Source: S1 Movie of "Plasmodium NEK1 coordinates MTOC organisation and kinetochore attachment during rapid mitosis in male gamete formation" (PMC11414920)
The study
The authors tag NEK1, a NIMA-related kinase, in the rodent malaria parasite P. berghei, follow where it is in living cells at several life-cycle stages, and test its function by conditional knockdown. The main focus is male gamete formation, in which an activated male gametocyte goes through three rapid rounds of genome replication and mitosis within about 8 min, without nuclear envelope breakdown.

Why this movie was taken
It is part of the basic description of NEK1 location over time. It shows a live male gametocyte, purified from mouse blood and activated in ookinete medium, filmed about 1 to 2 min after activation, around the first round of mitosis. Green is NEK1-GFP, expressed from the endogenous gene; blue is Hoechst (DNA). Single merged panel, widefield fluorescence, 63x objective. The methods give 5 s intervals for time lapses and say that fluorescence fades by bleaching during filming. No clock or scale bar is printed in the frames shown.

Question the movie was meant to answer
Where is NEK1-GFP relative to the DNA soon after activation, and does its distribution change over time?

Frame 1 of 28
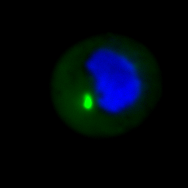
This cell is a male gametocyte just released from its dormant block: ookinete medium mimics the mosquito gut, and within about 8 min the cell must replicate its genome three times, build spindles inside an intact nuclear envelope, and assemble eight axonemes in the cytoplasm. Other work shows that these jobs are coupled by a bipartite microtubule-organising centre (MTOC), with a cytoplasmic part that forms basal bodies and an inner, nuclear part that serves as spindle pole, joined across the envelope. NIMA-related kinases in other eukaryotes act in centrosome separation and mitotic entry, so the movie asks whether NEK1 sits at such a site and whether it redistributes as mitosis begins.

At this moment NEK1-GFP is concentrated in a single compact focus beside the DNA, facing its indented side, with a weak diffuse pool through the cytoplasm. The DNA is one large, undivided mass. A single focus next to the nucleus fits an MTOC that has not yet visibly split, though no MTOC marker is present to prove it. The focus tapers at one end, which could mean early elongation or two unresolved bodies; its saturated signal hides internal structure. The gap from the Hoechst signal does not tell which side of the unlabelled envelope NEK1 occupies.

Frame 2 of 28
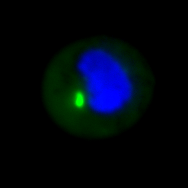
NEK1 stays gathered in one perinuclear focus, and the male gametocyte has not visibly split its presumed MTOC over this step, about 5 s if the stated interval applies. The whole cell drifted, carrying the focus and the DNA with it, so their moving together does not show that the focus is tethered to the nucleus. Relative to the DNA, NEK1 keeps its place beside the same indented side, with the same tapered end, and the weak cytoplasmic pool persists. This makes the taper less likely to be a momentary blur, but it still does not separate early elongation from two unresolved bodies.

The DNA remains one undivided mass. Its outline is slightly smoother and the small notch facing the focus is less distinct, probably because the nucleus tilted or moved in focus; this is too slight to read as chromosome segregation. Replication may be under way, but Hoechst brightness in one widefield plane cannot show it.

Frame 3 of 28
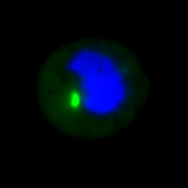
The male gametocyte still holds NEK1 in one focus, with no sign of a second body, while its nucleus changes shape or orientation around that site. The cell and the bulk of the DNA drifted together, but the lobe far from NEK1 swung out further, so the mass now curves more deeply around the NEK1-facing side. The focus kept its place beside the near lobe while the gap to the DNA narrowed by about a fifth. This is compatible with an MTOC held near the nuclear envelope while the rest of the nucleus turns, but a tilt or focus change in a single plane could give the same picture.

NEK1's focus keeps the same size and the same tapered end, so the taper is a stable feature, though it still cannot separate early elongation from two unresolved bodies. The DNA remains continuous, and its bending is not segregation. Hoechst brightens in both lobes, so the broader bright area is partly an overall rise in signal; dye still loading into a live cell, focus and new DNA cannot be told apart here.

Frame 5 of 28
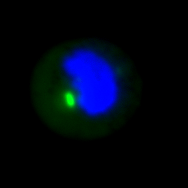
NEK1 remains in one focus beside the near lobe of the DNA, but the body carrying it has turned: over about 10 s its long axis tilts steadily by roughly 25 degrees, one end now leaning toward the DNA, while its distance from the DNA hardly changes. A presumed MTOC pivoting at the nuclear surface would do this, as would a small roll of the whole cell. The focus is also slightly slimmer and less tapered, so its elongated form is clearer; bleaching or focus could explain that, and no gap or second body has appeared.

The DNA is still one mass. The deeper curve has partly opened again as the far lobe filled out, and a Hoechst-poor patch in that lobe, possibly the nucleolus, faded at the same time. Hoechst keeps rising across the nucleus and is reaching the display limit, with the dim far lobe catching up on the near one, so much of this filling is gain in signal rather than a change of shape. A faint spot across the nucleus was already present, so it is not evidence of a newly separated pole.

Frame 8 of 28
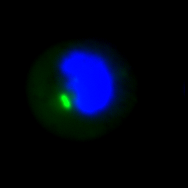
NEK1's focus is becoming a slender rod, and this male gametocyte may be starting to separate its presumed MTOC into two, although nothing has visibly parted yet. Over about 15 s, if the stated interval holds, NEK1's bright core has narrowed by nearly a fifth and lengthened by about a tenth. It has lost its taper and is now nearly parallel-sided with two full ends, but it shows no definite waist. Two closely spaced bodies beginning to move apart would produce this. So would an MTOC turning edge-on, with bleaching trimming the saturated sides; the narrowing outpaces the lengthening, so that remains a serious alternative. In other work an amorphous, deuterosome-like MTOC gives rise after activation to two tetrads of basal bodies coupled to intranuclear poles (PMC8789139).

The rod continues its slow tilt and lies roughly along the facing DNA surface, as expected if separation proceeds along the nuclear envelope. A weak patch of NEK1 now shows between the rod and the DNA; it could be new, or simply unmasked as the core narrows. The DNA remains one mass, so any MTOC change precedes visible segregation. The cytoplasmic NEK1 pool dims slightly, probably from bleaching rather than recruitment.

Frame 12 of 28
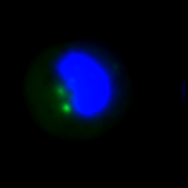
The male gametocyte has now split its NEK1 focus into two bodies, most likely a duplicated MTOC separating its spindle poles for the first mitosis. If the 5 s interval holds, NEK1 shows a clear waist 5 s after the last view and two resolved centres by 10 s; their spacing then about doubles in the next 10 s, to roughly a sixth of the cell's width. That resolution makes the edge-on MTOC unlikely as the sole explanation for the rod. Relative to the DNA, one body stays beside the near lobe while the other does about two thirds of the travelling, along the indented face. In other work a kinetochore-decorated spindle stretches across one side of the nucleus at this stage (PMC7340582); spindle microtubules probably push these poles apart, but none are labelled here.

A third, much weaker patch of NEK1 lies between the two bodies on the side facing the DNA and stays midway as they part. It could be a little NEK1 on the young spindle or in the nucleoplasm beside it, or out-of-focus signal.

The travelling body dims and blurs more, probably because it moves out of focus, although unequal NEK1 loss is possible. Both weaken, which bleaching and shared protein could explain. The DNA remains undivided, so the NEK1 split precedes any visible division of the DNA mass.

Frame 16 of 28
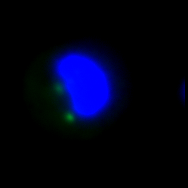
The male gametocyte's two presumed spindle poles keep moving apart, in opposite directions along the indented face. Over about 20 s at the stated interval, the spacing between the NEK1 bodies grows by about 80%, to over a quarter of the cell's width, at a fairly steady pace. The travel has swapped: the body beside the near lobe now moves about three times as far, sliding toward the end of that lobe, while its partner makes most of its smaller shift in the first 5 s and then nearly stops.

Opposite motion while both stay close to the DNA fits a spindle lengthening along the nuclear envelope, probably pushed by sliding microtubules, though the spindle is unlabelled. The weak NEK1 patch between the bodies stretches into a faint band on the DNA side and sinks toward background, as diluted spindle or nucleoplasmic protein would, and as bleaching would too. The DNA stays one mass, but its indented face flattens, through either spindle growth, rising Hoechst signal or a tilt.

Both bodies and the cytoplasmic pool dim together, which points to bleaching. The partner stays blurrier and weaker, so part of its movement may be in depth.

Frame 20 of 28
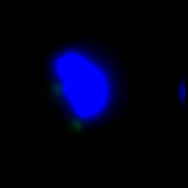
The male gametocyte's presumed spindle poles are still moving apart, and one now rounds the end of the DNA rather than just sliding along one face. Over about 20 s at the stated interval, the NEK1 bodies separate by about a third more, to nearly two fifths of the cell's width. The distance gained is about three quarters of that in the interval before, so separation continues but is beginning to slow in this plane. The near-lobe body does nearly all the travelling, passing the lobe's tip, while its partner barely shifts beside the indented face. Spindle microtubules sliding apart along the nuclear envelope would probably produce this; a roll of the nucleus could add to it. The envelope is unlabelled, so the pole may have passed the chromatin without leaving the nuclear surface.

The near-lobe body now blurs too, so some movement may be in depth and the true spacing larger. The DNA stays one mass, with no segregation.

NEK1 dims at both bodies and in the cytoplasm, again favouring bleaching. Hoechst haze keeps growing around this nucleus. A neighbour's signal also increases, but that cell is only just entering view, so it is a poor control: dye loading, focus and replication cannot be separated, and the saturated signal does not measure DNA content.

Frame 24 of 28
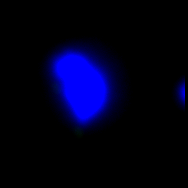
The male gametocyte continues to separate its presumed spindle poles, and its DNA now tapers toward the pole beyond the near lobe. At the stated interval, the NEK1 bodies move a little under a fifth further apart over about 20 s, reaching some 45% of the cell's width. The gain is smaller again than in the interval before, so the separation is slowing without having stopped. As before, the body past the lobe's tip travels most, moving outward, while its partner stays by the indented face.

The lobe's rounded end becomes narrower and extends toward the departing body, with little matching shift at the opposite end, so whole-cell drift does not explain it. A lengthening spindle pushing out the intact envelope, or drawing chromatin along, could do this; a tilt could too. The DNA stays one mass, so this is not yet division of the nucleus.

Both NEK1 bodies are now barely detectable, so their positions are less certain. The joint fading still favours bleaching, though real loss of NEK1 from the poles cannot be excluded.

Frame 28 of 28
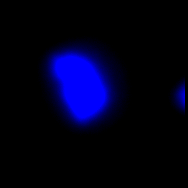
The male gametocyte still holds its DNA as one mass, but NEK1 can no longer report where the presumed spindle poles are. Before it is lost, the two faint bodies creep further apart for about 10 s at the stated interval, by a few per cent, with the body beyond the tapered lobe still moving outward. The weaker body beside the indented face drops out first, and the other leaves only a trace about 5 s longer. Loss of the dimmer body first, after a long joint decline, is what bleaching would produce; true release of NEK1 from the poles is not excluded. Elongation had therefore slowed but not visibly stopped when the signal ended, and what follows is unknown.

The tapered lobe does not extend further and its end becomes slightly blunter, so my suggestion that the spindle was pushing or drawing it out is weaker, and tilt or focus more likely.

Overall, NEK1 went from one perinuclear focus to two widely separated bodies in roughly two minutes, without visible division of the DNA mass. That fits other work, in which genome duplication proceeds through three rounds without nuclear division until gametes bud (PMC7340582).

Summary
An activated male gametocyte must replicate its genome and build successive spindles inside an intact nuclear envelope while assembling axonemes in the cytoplasm. In other work, a bipartite MTOC spanning the envelope couples these jobs (PMC8789139). Times below run from the start of filming and assume 5 s per frame.

From 0 to about 20 s, NEK1 is concentrated in one focus beside the DNA, with a weak cytoplasmic pool. By about 35 s the focus is a slender rod, at 40 s it has a waist, and by 45 s it has become two bodies. Their spacing about doubles by 55 s, then grows by about 80%, a third and a fifth over successive 20 s intervals, so separation slows but does not stop while it can be followed. By 95 s one body has passed the end of the near lobe while the other remains beside the indented face; by 115 s they lie nearly half a cell width apart. They probably mark separating spindle poles, pushed by an unlabelled spindle. NEK1 dims throughout, is barely detectable by 115 s and is lost by 135 s, most likely through bleaching. The DNA remains one mass.

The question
NEK1 starts as a single focus just outside the Hoechst-stained DNA, next to its indented side (frames 1 and 3). Its distribution does change: the focus splits into two bodies (frame 10), which move apart until one lies beyond the end of a DNA lobe (frame 20). The movie answers this clearly for position relative to DNA and for the split.

It answers only partly what that location is, because it carries no MTOC, kinetochore, spindle or envelope marker. Sister movies of other cells support the pole reading: NEK1 caps both ends of a bridge of the kinetochore protein NDC80 (S3) and of ARK2, a spindle protein in other work (S5; PMC10499817). In S3 NEK1 also persists at both poles while fading, which favours bleaching over release here. There the NDC80 bridge parts into two while the DNA is still one mass, so an undivided DNA mass does not show that kinetochores have yet to separate. The side of the envelope and the late behaviour remain unanswered.

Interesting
First, the two NEK1 bodies differ. The one farther along the indented face is dimmer once resolved (frame 12) and moves more at first; later its partner travels more, and their brightness evens out. This could reflect old and new MTOCs with unequal NEK1 or anchorage. Confidence is low, because depth and nuclear rolling could explain it. Fast volumetric imaging with centrin and spindle-pole markers would test it.

Second, one body lies beyond the DNA (frame 20), and a weak patch of NEK1 bridges the two bodies on the DNA-facing side (frames 9 to 14). Both are real in this plane, with moderate confidence. Hoechst need not fill the nucleus: in S5 the ARK2 spindle runs past the Hoechst mass to its NEK1 caps. A nuclear pole ahead of the chromatin, with some NEK1 on or beside the spindle, would fit, but NEK1 on the cytoplasmic side of the MTOC is not excluded. Expansion microscopy with basal-body, nuclear-pore and tubulin labels would separate these.

Third, two faint spots lie away from the main bodies, one across the nucleus (frames 3 and 12) and one at the indented DNA margin (frames 5 to 16). They could be organelle DNA, autofluorescence or minor NEK1 sites; confidence is very low, although similar faint spots occur in S3 and S5. Untagged parasites and apicoplast or mitochondrial markers would distinguish them.

